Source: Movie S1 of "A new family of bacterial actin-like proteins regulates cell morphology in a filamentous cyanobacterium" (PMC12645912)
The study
The authors study two adjacent chromosomal genes, fcmB and fcmC, picked up in a transposon screen for genes involved in hormogonium development and motility. Hormogonia are specialised filaments dedicated to gliding movement, formed from non-motile vegetative filaments. The authors made unmarked in-frame deletions of each gene and compared them with the wild type.

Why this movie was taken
It complements plate assays of colony spreading by looking at individual filaments. Hormogonia were induced in liquid culture by removing sucralose; 2 µL was then spotted on AA/4 medium with 0.5% noble agar, covered with a coverslip and imaged on a dissecting microscope. There is no fluorescent marker; filaments look dark on a light background. Three panels, labelled in the frames: wild type (left), fcmB deletion (middle), fcmC deletion (right). One frame every 15 s, 121 frames, clock 00:00 to 30:00 (min:s). Scale bar 300 µm, in the left panel.

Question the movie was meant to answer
Do individual filaments of each strain move, and how do their shapes and paths compare between strains?

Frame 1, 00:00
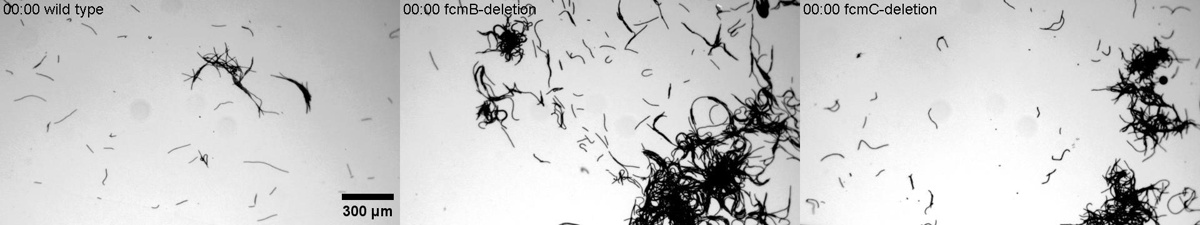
Each dark thread is a chain of photosynthetic *Nostoc punctiforme* cells, and these chains should be hormogonia, since removing sucralose lifts the block on their development. Vegetative filaments become hormogonia through division without growth, giving small cells in filaments that break free. Earlier work shows that each hormogonium cell carries type IV pili in rings near its junctions with its neighbours. The pili extend, grip the surface and retract, aided by secreted polysaccharide, and a chemotaxis-like system aligns the cells so that they pull the same way. A flexible chain must therefore coordinate many small motors along its length, and the deletions ask whether FcmB and FcmC are needed for that pulling, or for the filament shape that turns it into travel.

At the start, shape already differs between strains. Wild-type filaments lie mostly straight or gently bowed, singly or in a few loose bundles. Many lone fcmC-deletion filaments are hooked or S-shaped. The fcmB-deletion strain has some straight short filaments, but arcs and wide loops emerge from its dense tangles, where filaments also run side by side in thick bundles. Both mutant fields hold more clumped material, so crowding could contribute to bending there, though not readily in isolated fcmC filaments. A single frame cannot show whether any filament is gliding.

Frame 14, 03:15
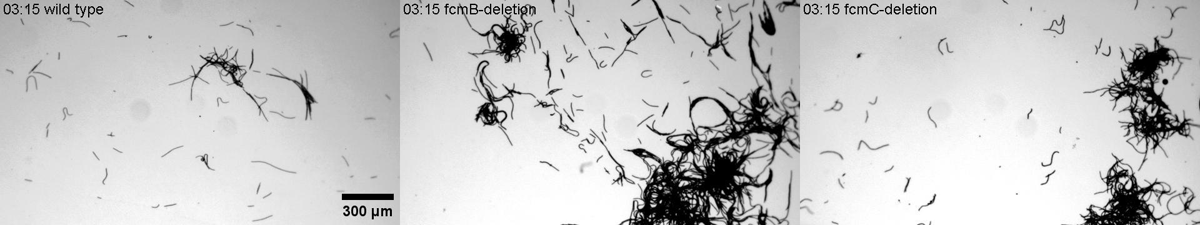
Gliding is now visible in the wild type and clearly in the fcmB deletion, so losing FcmB does not abolish the pulling machinery. A curved fcmB-deletion filament inside the large loop slides into the loop's wall by about 02:45, while the loop and a nearby long bundle thicken in places as filaments redistribute along them. Several isolated short filaments there barely shift, so travel is favoured alongside other filaments, perhaps because deposited polysaccharide gives pili better grip.

Wild-type filaments creep across open agar and extend from the clump. Two on the left bend from nearly straight into a hook or arch, so curvature is not unique to the mutants. Such bending could arise when the leading cells stall or turn while those behind keep pushing.

Several isolated fcmC-deletion filaments shift or turn over in the first minute along with loose specks, probably as the drop settles, and then stay put. One small bent filament flips with its bend intact, so at least that bend did not come from pulling on the agar. Near the top, a hooked pair begins to part by 03:15, and a folded group changes shape, so some filaments are active.

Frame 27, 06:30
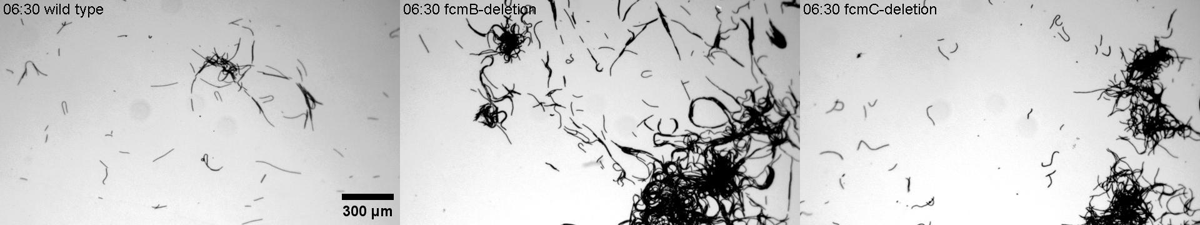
Hormogonia in the fcmB deletion use each other as tracks but do not depend on them. Darker stretches shift around the large loop while its outline holds, consistent with filaments gliding along a shared closed path. One filament slides straight out of the loop's wall, reaches a small, nearly stationary filament by about 06:00, and has separated from the loop by 06:30. This weakens my earlier suggestion that neighbours are needed for good travel, although polysaccharide already on the agar could still help. Nearby, the long bundle thins and separates as curved filaments peel away, so adhesion between filaments is reversible.

Wild-type filaments slide out of their bundle, and below the clump a crescent glides away from a hooked filament that stays behind. Several others have folded into hairpins on open agar. In another filamentous cyanobacterium such buckling goes with lost agreement on direction along the filament (PMC12286601).

The fcmC-deletion strain now splits into still and moving filaments. About half of the lone ones keep both place and bend. In the parted pair, one filament straightens and the other, a crescent, slides round its own curve. The folded group releases a hairpin, and a long filament lengthens outward from a clump. Some FcmC-less filaments can therefore travel on open agar.

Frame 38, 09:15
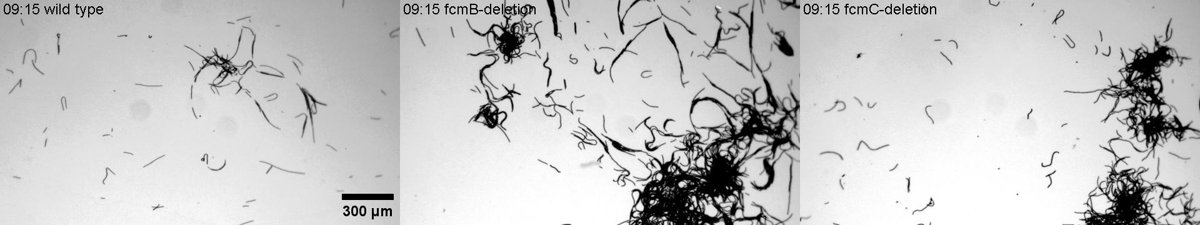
Hormogonia in the fcmB deletion are leaving the shared circular track and joining neighbouring streams. The loop's lower-left wall thins and opens from about 07:30. Its dense stretch moves up the left side, one filament projects tangentially from the shoulder, and another reaches toward the tangle below, leaving an arch. The closed path I described was therefore temporary: it probably persists only while enough filaments keep following one another, and a filament that leaves tends to straighten. Above it, separate strands lengthen until they meet by 09:15, and a lone arc slides along its own curve into one of these junctions. That shows travel without a visible neighbour, and probably capture by adhesion on contact.

Wild-type filaments also keep extending from the clump, one pair forming a tall arch, while the nearby bundle splays into a fork.

Among isolated fcmC-deletion filaments, the still ones remain exactly in place, but the hairpin glides bend-first for about 60 µm with its shape unchanged. Both arms moving alongside each other would require its two halves to push toward the bend, so their directions probably disagree. The crescent continues round its curve. The long strand lengthens from the clump at about 20 µm per minute, and curved filaments slide into the gap between the two clumps.

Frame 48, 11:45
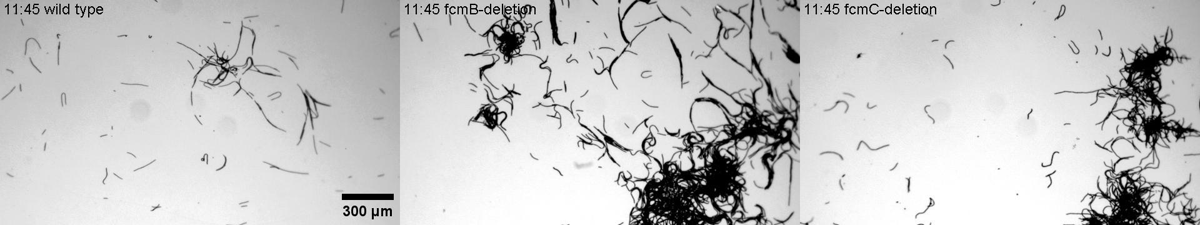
Hormogonia lacking FcmB keep moving along shared streams and passing between them. The filament projecting from the large loop's shoulder leaves it by 10:30, crosses a short gap of bare agar and stays joined to the neighbouring strand, consistent with capture by contact. The loop's dense stretch passes over its top toward the tangle, while new dark segments follow along the left wall. To the right, a thick stretch of the long stream slides down and frays into the tangle, a side arc is drawn in, and another dense stretch arrives behind. Bundles thus act as traffic routes whose thickness reports passing filaments, probably held together by secreted polysaccharide.

Wild-type filaments join on contact too: a short one that touched a long, gently curved filament turns to lie along it by 11:45. A lone straight one glides along its own axis, and one from the clump extends further.

The fcmC-deletion strain still mixes fixed and moving filaments. The hairpin glides on bend-first by about 40 µm, the crescent keeps circling, and its former partner slides off, now much straighter. The clumps nearly meet as curved filaments extend between them. Bent filaments can therefore move, so curvature alone does not explain why the others stay still.

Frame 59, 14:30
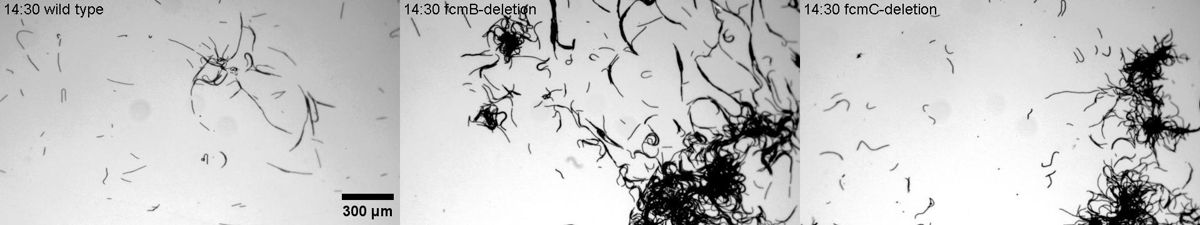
Hormogonia in the fcmB deletion now drain the loop faster than others refill it, so the shared track frays. Its dense stretch slides over the top and down the right side by about 13:00. The upper wall then thins, filaments project from the left shoulder, and one curves into the interior by 14:30. A strand below had meanwhile bridged the loop's lower left, so these paths can be rerouted as well as lost. Above, a stream leading away from the tangle draws in its side branch and extends across bare agar until its narrow tip touches the neighbouring strand at 14:30. This again suggests capture on contact, probably through polysaccharide or pili.

A hooked wild-type filament opens and another lengthens from the clump, showing that bends are reversible in moving filaments.

In the fcmC deletion the still filaments hold every bend, while the hairpin moves about 60 µm further and the crescent slides round from the top of its circle to the lower side. The long strand at the clump's edge bows and advances at about 20 µm per minute. FcmC loss therefore does not abolish force. For the strand, contact with the clump may still help traction or supply a push, but the hairpin and crescent have no such neighbour.

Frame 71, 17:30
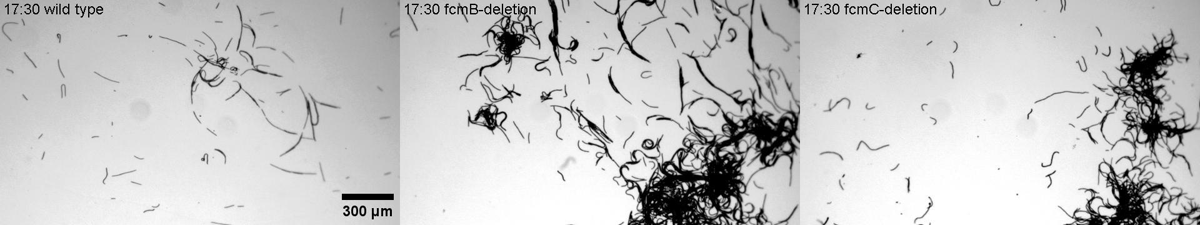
Hormogonia lacking FcmB now abandon the loop as a closed circuit and reconnect what remains to neighbouring streams. The strand outside its upper left extends until its tip meets the filament projecting from the shoulder at about 15:30, and the joint holds. The left wall meanwhile buckles, thins and opens, leaving an arch that leads from this new junction into the tangle. Filaments probably follow whichever continuous path offers contact, so capture in one place can help starve another. To the right, the branched stream loses its lower connection and splits, while a lone arc glides across open agar and joins its upper part by about 17:00. At the tangle's edge, a curling bundle closes into a ring about 65 µm across, so a new closed track forms as the old one fails.

A wild-type filament slides out from the clump, and another strand reaches the neighbouring bundle, so this strain also bridges gaps.

The still fcmC-deletion filaments keep their places and bends. The crescent sweeps round the far side of its circle, the hairpin moves another 50 µm, and the long strand advances about 70 µm and looks almost free of its clump. Continued travel after separation would argue against its simply being pushed.

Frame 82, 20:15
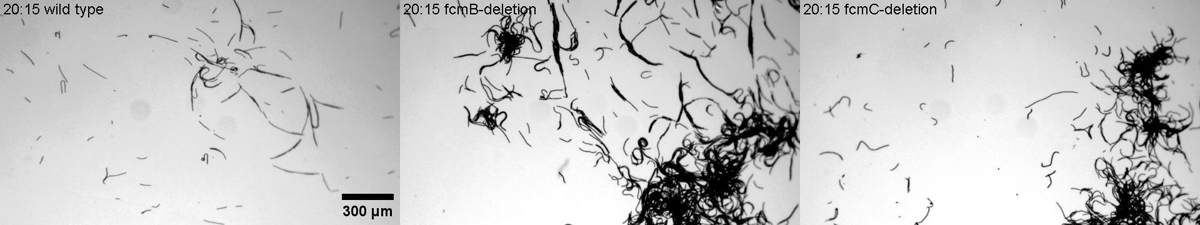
Hormogonia lacking FcmB turn the remains of the loop into a branching junction. The strand that captured the loop's shoulder keeps sliding past that joint, and its lower tip reaches a curved strand arriving from the side by about 19:00. The loop's leftover lower wall also links to the joint by about 18:30. By 20:15 the branch below the joint has thickened, while the arch leading to the tangle has thinned and broken on its far side. Traffic is probably being diverted into the better-supplied branch, so adhesion at the joint redirects filaments without locking them in place. At the tangle's edge, a second, larger coil forms beside the tight ring.

A wild-type strand still reaches the bundle, and straight filaments cross open agar around it; one meets a folded hairpin at 20:15.

The long fcmC-deletion strand draws its trailing end away from the clump as fast as its tip advances, about 20 µm per minute. Pushing from the clump is therefore unlikely, and this filament propels itself. The crescent has now completed a full circle since 11:45, while the hairpin nears the clump. The other lone filaments remain fixed, so being still looks like a state of some filaments rather than a shared slow speed.

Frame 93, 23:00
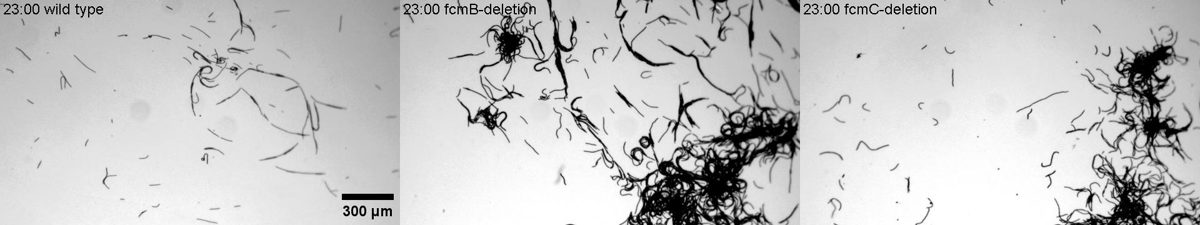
Hormogonia lacking FcmB switch traffic at the branching junction, so no branch keeps its lead. The feeding strand above draws down into the joint by about 22:00, leaving behind the small stationary filament that traffic has touched since 06:00. The lower right branch thins near the joint as its dense part slides outward. The arch toward the tangle, nearly spent at 20:15, loses its far end but thickens at its base from about 22:00. This weakens my idea that the better-supplied branch keeps capturing traffic; incoming filaments probably follow whichever neighbours they contact, or some reverse. The curved strand on the left separates from the junction's branches and lengthens down to the tangle by about 22:30, so adhesion there was again temporary.

Wild-type filaments open a second, upper route: a strand from the clump extends until it meets the top of the bundle by about 23:00. The straight filament slides over the hairpin.

The long fcmC-deletion strand, now well clear of the clump, moves almost another 60 µm at both ends without slowing. The hairpin reaches the clump's fringe and unfolds, and the crescent keeps circling. Several bent neighbours remain motionless, so self-propulsion without FcmC is not slow where it occurs, but many filaments show none.

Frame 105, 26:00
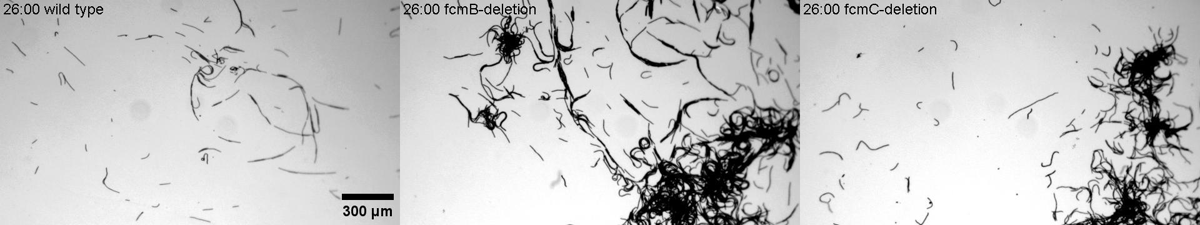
Hormogonia lacking FcmB reverse the traffic at the junction. The lower right branch, whose dense part slid outward before 23:00, now shortens as its filaments draw back round the bend and into the arch, which extends outward until its tip region meets a small hooked filament by about 25:00. This supports my suggestion that some filaments reverse, probably by switching which way their pili pull. In wild-type hormogonia the regulator HmpF moves to the new leading poles at reversal (PMC12288463). Below the joint, one strand detaches toward the tangle by about 24:30, while a neighbouring branch gathers its side filaments. Farther left, the bundle beside the clump reaches the curved strand by about 24:00, forming a continuous route to the tangle.

Wild-type filaments keep the new upper route, but the lower strand parts from its neighbour near the clump by about 24:00 and slides away from it.

The long fcmC-deletion strand travels another 60 µm outward, passing a short filament that never moves. A hooked filament that entered from the field's edge glides bend-first, sweeps over a tiny stationary one and moves on about 45 µm. Like the earlier hairpin, its arms trail together, which suggests that its halves pull toward the bend. Force is present there; agreement on direction may not be.

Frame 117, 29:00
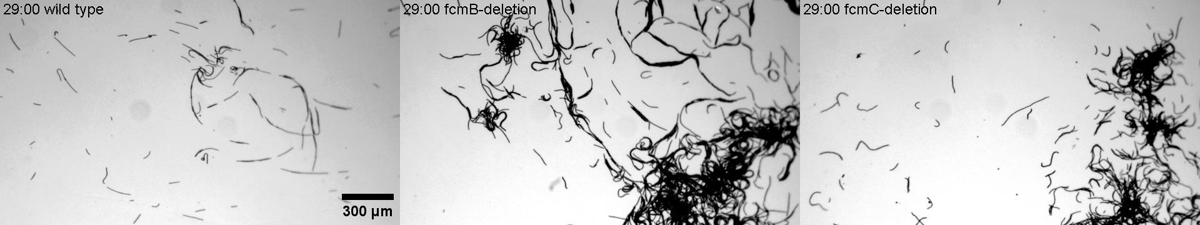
Hormogonia lacking FcmB pull the joint apart by travelling both ways from it. The arch's dense stretch slides outward from its bend while its tip extends over bare agar, and the branch below slides the other way until it reaches the tangle by about 29:00. The bend between them thins to a fork. Opposing traffic within one bundle fits each filament setting its own pulling direction, with adhesion too weak to hold them. Beyond the arch, the upper stream lets go of a strand rooted in the tangle by about 27:15 and draws its own hooked end back; the strand's free end stays where it was. Under the arch, a lone crescent turns from cup to arch in one place, probably gliding round its own curve, so in a bent filament motility may yield circling rather than travel.

A straight wild-type filament emerges beyond the hairpin it has been crossing, so contact need not capture.

The fcmC-deletion crescent likewise keeps circling, at about eight minutes a turn. The long strand advances another 60 µm, and the hooked filament glides about 65 µm, leaving the tiny stationary one behind. Many other lone filaments do not move at all, which fits filaments that are not pulling or are stuck at least as well as poorly coordinated ones.

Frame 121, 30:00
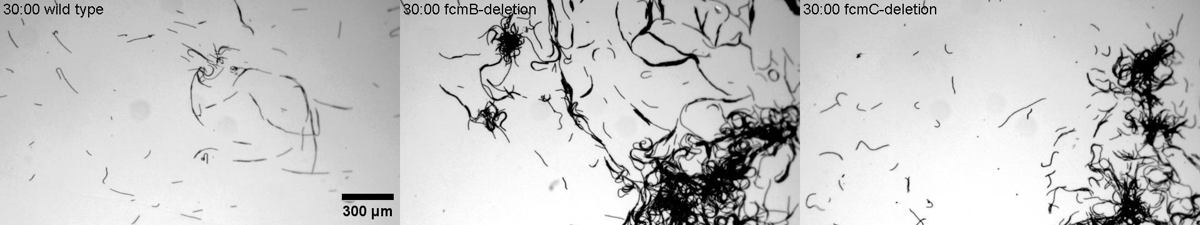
Hormogonia lacking FcmB keep rerouting to the end. Left of the arch, a bundle's thin leading filament crosses the last strip of bare agar and meets a strand fanning from the tangle by about 29:45, while its side filament is drawn in. The arch's own tip reaches the detached strand beyond it by 30:00. Both are consistent with capture by contact. The crescent beneath keeps turning with little displacement, supporting circling in a bent filament, and the ring at the tangle's edge is loosening into a spiral.

A straight wild-type filament reaches a small knot, and others keep gliding. The fcmC-deletion strand, crescent and hook keep moving while their fixed neighbours do not.

Across the half hour, FcmB is not needed for gliding. In any three minutes, about a fifth of tracked lone wild-type filaments moved less than 6 µm, against about a third without FcmB and half without FcmC. Yet FcmC-less filaments that travelled did so at roughly 20 µm per minute, near the 28 µm per minute of one steadily gliding wild-type filament. Losing FcmC thus seems to leave fewer filaments moving and more of them bent. Hairpins gliding bend-first hint at poor coordination, but filaments that never move could equally lack pilus activity or grip.

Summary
Hormogonia glide by extending and retracting type IV pili at many cell junctions, helped by polysaccharide; coordinated pulling should turn this into travel. Wild-type filaments moved throughout. Their clump thinned as filaments slid out, one strand reached the nearby bundle by 17:30 and a second route did so by 23:00; some lone filaments folded into hairpins, and one crescent glided round its own curve. Filaments lacking FcmB circulated around a shared loop until about 14:30, abandoned it by 17:30, coiled into a smaller ring, then joined, divided and reversed along bundles that formed a loose network by 30:00. Filaments lacking FcmC divided into two groups. About half of the lone ones stayed fixed with every bend intact. Others moved: a crescent circled once every eight minutes or so, hairpins travelled bend-first, and a long strand left its clump at a steady 20 µm per minute, covering about 250 µm between 17:30 and 30:00. The clumps also grew a fringe of bent filaments.

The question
The movie answers this partly. Some individual filaments of all three strains move, so neither protein is strictly required for gliding. Lone wild-type filaments are mostly straight or gently bowed and shifted a median of about 23 µm in three minutes; the figures were about 15 µm without FcmB and 5 µm without FcmC. Many fcmC-deletion filaments are hooked or S-shaped from 00:00, and their paths are often circles or slow hairpin drifts, with straight travel rarer. Those that travel are not much slower than a steady wild-type filament, so fewer moving filaments account for most of the difference. Circles and hairpins also occur in the wild type. One field per strain, with unequal crowding, cannot establish the cause or rule out variation between fields.

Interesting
1. Filaments lacking FcmB join on contact and later separate (09:15–30:00), and wild-type filaments do so too (09:15–11:45). Polysaccharide or pili may provide temporary adhesion. I am fairly sure of the events, unsure of the mechanism. Lectin staining of polysaccharide and matched-density imaging, including a pilus mutant, would test it.

2. Traffic in one fcmB-deletion bundle reverses or runs in opposite directions (23:00–29:00). Each filament may set its own polarity. I am moderately sure, because overlap hides individuals. Sparsely labelled filaments, with a tagged polarity protein such as HmpF, could be tracked.

3. In the fcmC deletion, filaments near each other either glide at about 20 µm per minute or do not move at all. Hairpins that travel bend-first (06:30–20:15, and another after 20:15) suggest halves pulling against each other, while a small bent filament that turned over in the first minute kept its bend, suggesting a fixed shape. I am sure of the motion, unsure of the cause. PilA staining and HmpF imaging of still and moving filaments would show whether the still ones lack pili or coordination; deleting the retraction motor would show which bends are structural.

